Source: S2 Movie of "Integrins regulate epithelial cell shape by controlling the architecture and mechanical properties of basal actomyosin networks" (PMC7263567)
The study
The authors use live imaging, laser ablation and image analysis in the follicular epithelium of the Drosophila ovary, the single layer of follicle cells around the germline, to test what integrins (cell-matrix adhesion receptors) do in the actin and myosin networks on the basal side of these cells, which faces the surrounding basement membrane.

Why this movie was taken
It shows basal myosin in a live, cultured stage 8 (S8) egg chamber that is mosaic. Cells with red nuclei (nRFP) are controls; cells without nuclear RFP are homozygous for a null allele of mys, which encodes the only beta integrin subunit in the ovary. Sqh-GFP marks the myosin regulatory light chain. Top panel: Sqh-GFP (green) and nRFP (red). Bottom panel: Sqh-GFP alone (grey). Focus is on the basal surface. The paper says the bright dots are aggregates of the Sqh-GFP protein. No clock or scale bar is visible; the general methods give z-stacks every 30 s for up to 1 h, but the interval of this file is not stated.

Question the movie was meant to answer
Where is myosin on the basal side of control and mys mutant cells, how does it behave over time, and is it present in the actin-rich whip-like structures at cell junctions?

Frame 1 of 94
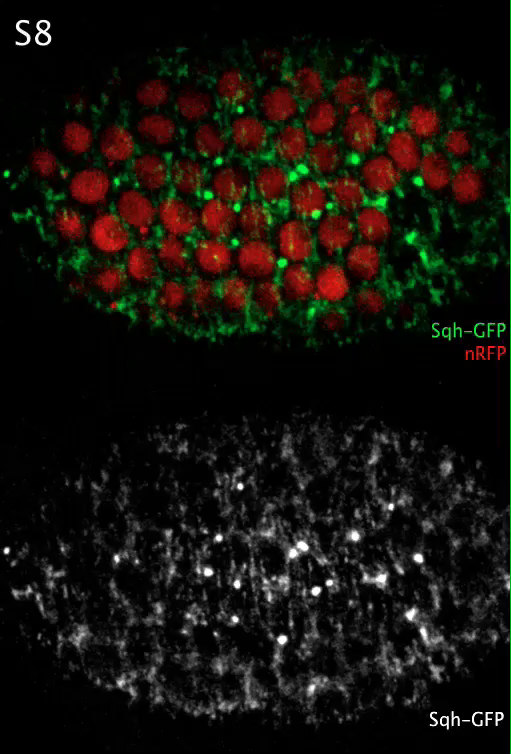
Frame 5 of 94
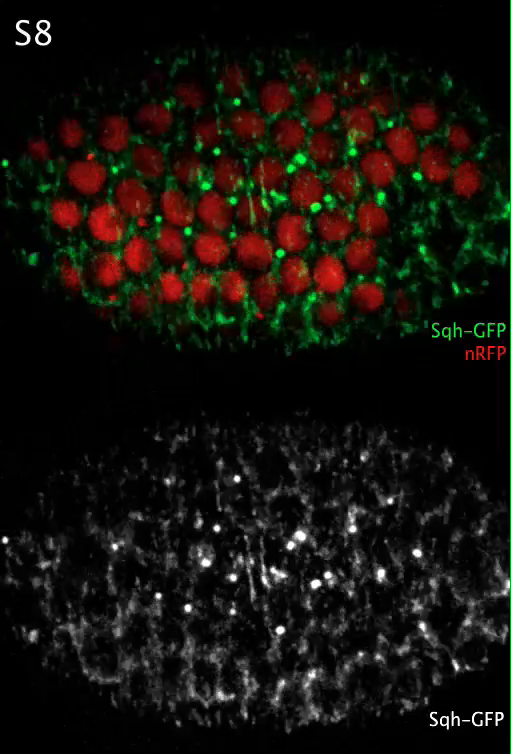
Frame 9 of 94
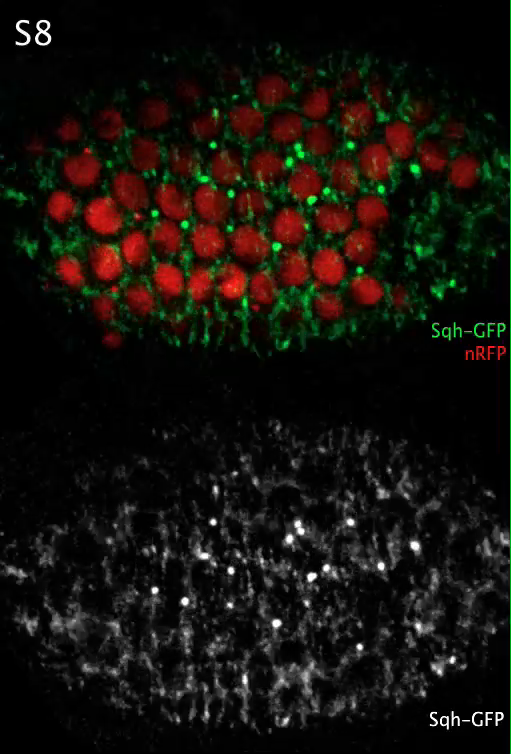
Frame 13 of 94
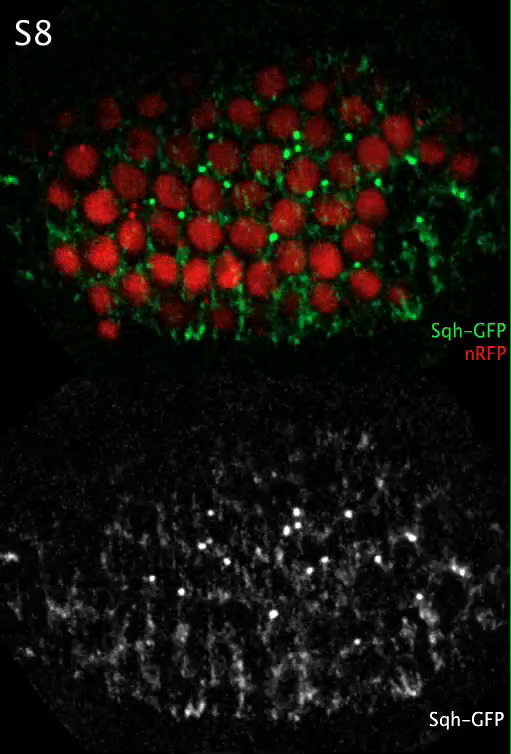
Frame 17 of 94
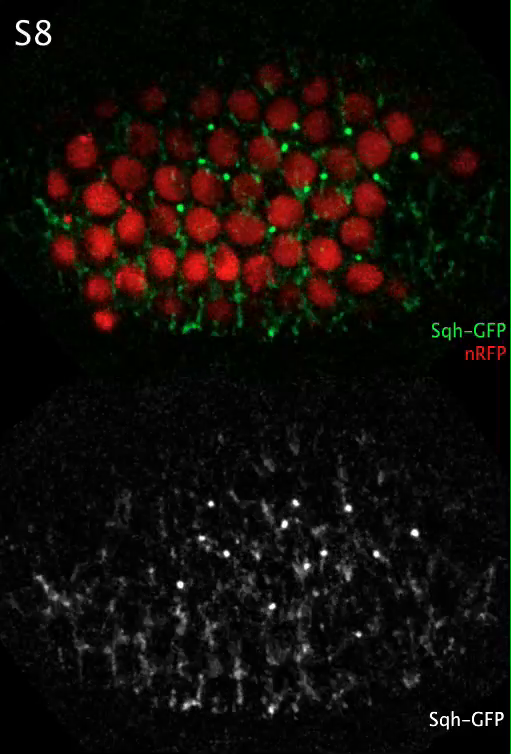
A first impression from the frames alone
Presumed integrin-null cells concentrate myosin into thicker, brighter strands and nets than most controls, without parallel arrays. Seen: the patch repeatedly forms strands among the thickest in the layer (around frames 1-5, 30, 35, 40, 56). At frames 35-48 these become curved nets around dark, nucleus-sized areas. Most controls of the same frames show thin cross-axis streaks. Known: integrins anchor the ends of basal actin bundles. Inference: without anchorage, myosin is not lost but collapses into fewer, denser, more peripheral structures, as if a tensed network had lost its end supports. Confounds: there is one patch, it lies on a curved pole, and controls near the other pole also form branched clusters.

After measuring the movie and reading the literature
Integrin-lacking patch shows brief bright myosin clumps
In one fly egg chamber, one patch of cells presumed to lack integrin has brighter, wider myosin strands than normal cells in each of the first 12 frames, but most of the extra width goes away once brightness is matched, so the movie does not show that losing integrin condenses myosin.

The decisive tests cannot be run here: there is no membrane or actin marker, no z-stack, and only one patch, at a curved pole of one S8 egg chamber. What follows describes that patch, not integrin-null cells in general.

Follicle cells crawl over their basement membrane on parallel, myosin-bearing stress fibres held by integrins. The first reader saw thick bright strands and nets in a presumed integrin-null patch and proposed that myosin collapses into dense peripheral structures once its anchors are lost.

The strands exist. Frames 1-9 show thick branched Sqh-GFP; single bright strands return at 30, 35 and 56, and nets surround dark areas at 40-44. S2 Fig marks the region as mys. Against controls at equal distance from the tissue edge, the patch is brighter (AUC 0.79) and wider (0.74) in 12 of 12 early frames. Afterwards both sit at 0.54-0.56. With brightness matched, width is 0.56, 0.54 and 0.45 in the three periods. Early signal is less concentrated (0.35) and no less aligned (0.57). Alignment is lower only in frames 30-56 (0.41).

Some numbers go the other way. Late concentration is above controls in 21 of 26 brightness-matched frames (0.61) and the brightest pixels in 23 of 26. The opposite pole lacks the early excess (0.33) and is not misaligned later (0.54), so pole position alone does not explain the patch. My filters removed some compact strand pieces, and the window method misses the visible frame 35 strand. The late null is moderate.

The nets are weak evidence for peripheral myosin, because controls also have less Sqh over their nuclei than around them. Late RFP-positive discs at the same pole are poorly aligned too (0.39). Overall signal falls by a third by frame 17. The two S10 myosin movies disagree (23/24 against 0/26 frames).

The paper reports fewer actomyosin fibres in S8 mys cells, and S3A Fig shows thick oblique strands in fixed mutant cells without comment. At S10 the mutant protrusions lack myosin; integrin or talin RNAi leaves myosin medio-basal (PMC5399299). Terminal mys clones disorganise, and detached pre-follicle cells have raised basal myosin (PMC6918751), a possible cause of the early episode.

I conclude: bright strands confirmed early, the general 'thicker than most controls' not confirmed after frame 12, and collapse from lost end supports not supported. Sparse, slightly disordered fibres fit known integrin loss; the cause of the early episode is untested.

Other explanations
1. Integrin loss makes myosin collapse into fewer, denser, peripheral bundles (about 15%). For: early bright branches; S3A Fig; late top-10% concentration 0.61, 21/26 frames after brightness matching; S6 movie concentration 21/26; cortical F-actin doubles in S9 mys cells. Against: early concentration 0.35; late width 0.45 after matching; S4 movie 8/24; paper's S10 protrusions lack myosin (Fig 2); myosin stays medio-basal after integrin or talin RNAi at S9-S10 (PMC5399299). Peripheral position untested.

2. Terminal mys cells constrict basally, detach or multilayer, with raised basal myosin (about 18%). For: PMC6918751 shows that mys clones disorganise the epithelium only at termini and that detached mutant pre-follicle cells are basally enriched in Sqh. Against: earlier stage; layering is not visible here; excess not sustained.

3. Focus, bleaching or display scaling alone (about 7%). For: signal falls by a third by frame 17. Against: the early excess is relative to controls of the same frame.

Aggregates mistaken for strands: not needed; dots were removed and the branched strands remain.

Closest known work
Nearest: PMC7263567 (opened): same movie and genotype; fewer S8 fibres. Left over: S8 strand width, brightness and alignment, measured here in one patch only. PMC6918751 (opened, passages): terminal mys clones disorganise, detached pre-follicle cells have raised basal Sqh; differs in stage, no strand architecture. PMC5399299 (opened, passages): beta-integrin or talin RNAi lowers basal myosin at S9-S10 and it stays medio-basal. PMC8610420 (opened, passages): migratory-stage stress fibres treadmill with many internal adhesions, so 'lost end supports' is too simple at S8; no mys clones in the passages read. PMC9752845 (opened, Parvin/ILK): no relevant myosin passage found. Not opened: Delon and Brown 2009; He et al. 2010.

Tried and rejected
Whole-patch windows: few edge-matched windows, over-broad dot filter, misses the frame 35 strand; replaced by small discs. Peripheral-to-medial ratio: impossible without cell borders. Frames 66-93 same-pole test: mixed identity, a hint only. S4/S6 masks by GFP threshold are approximate. No independent-events statistic: one patch.

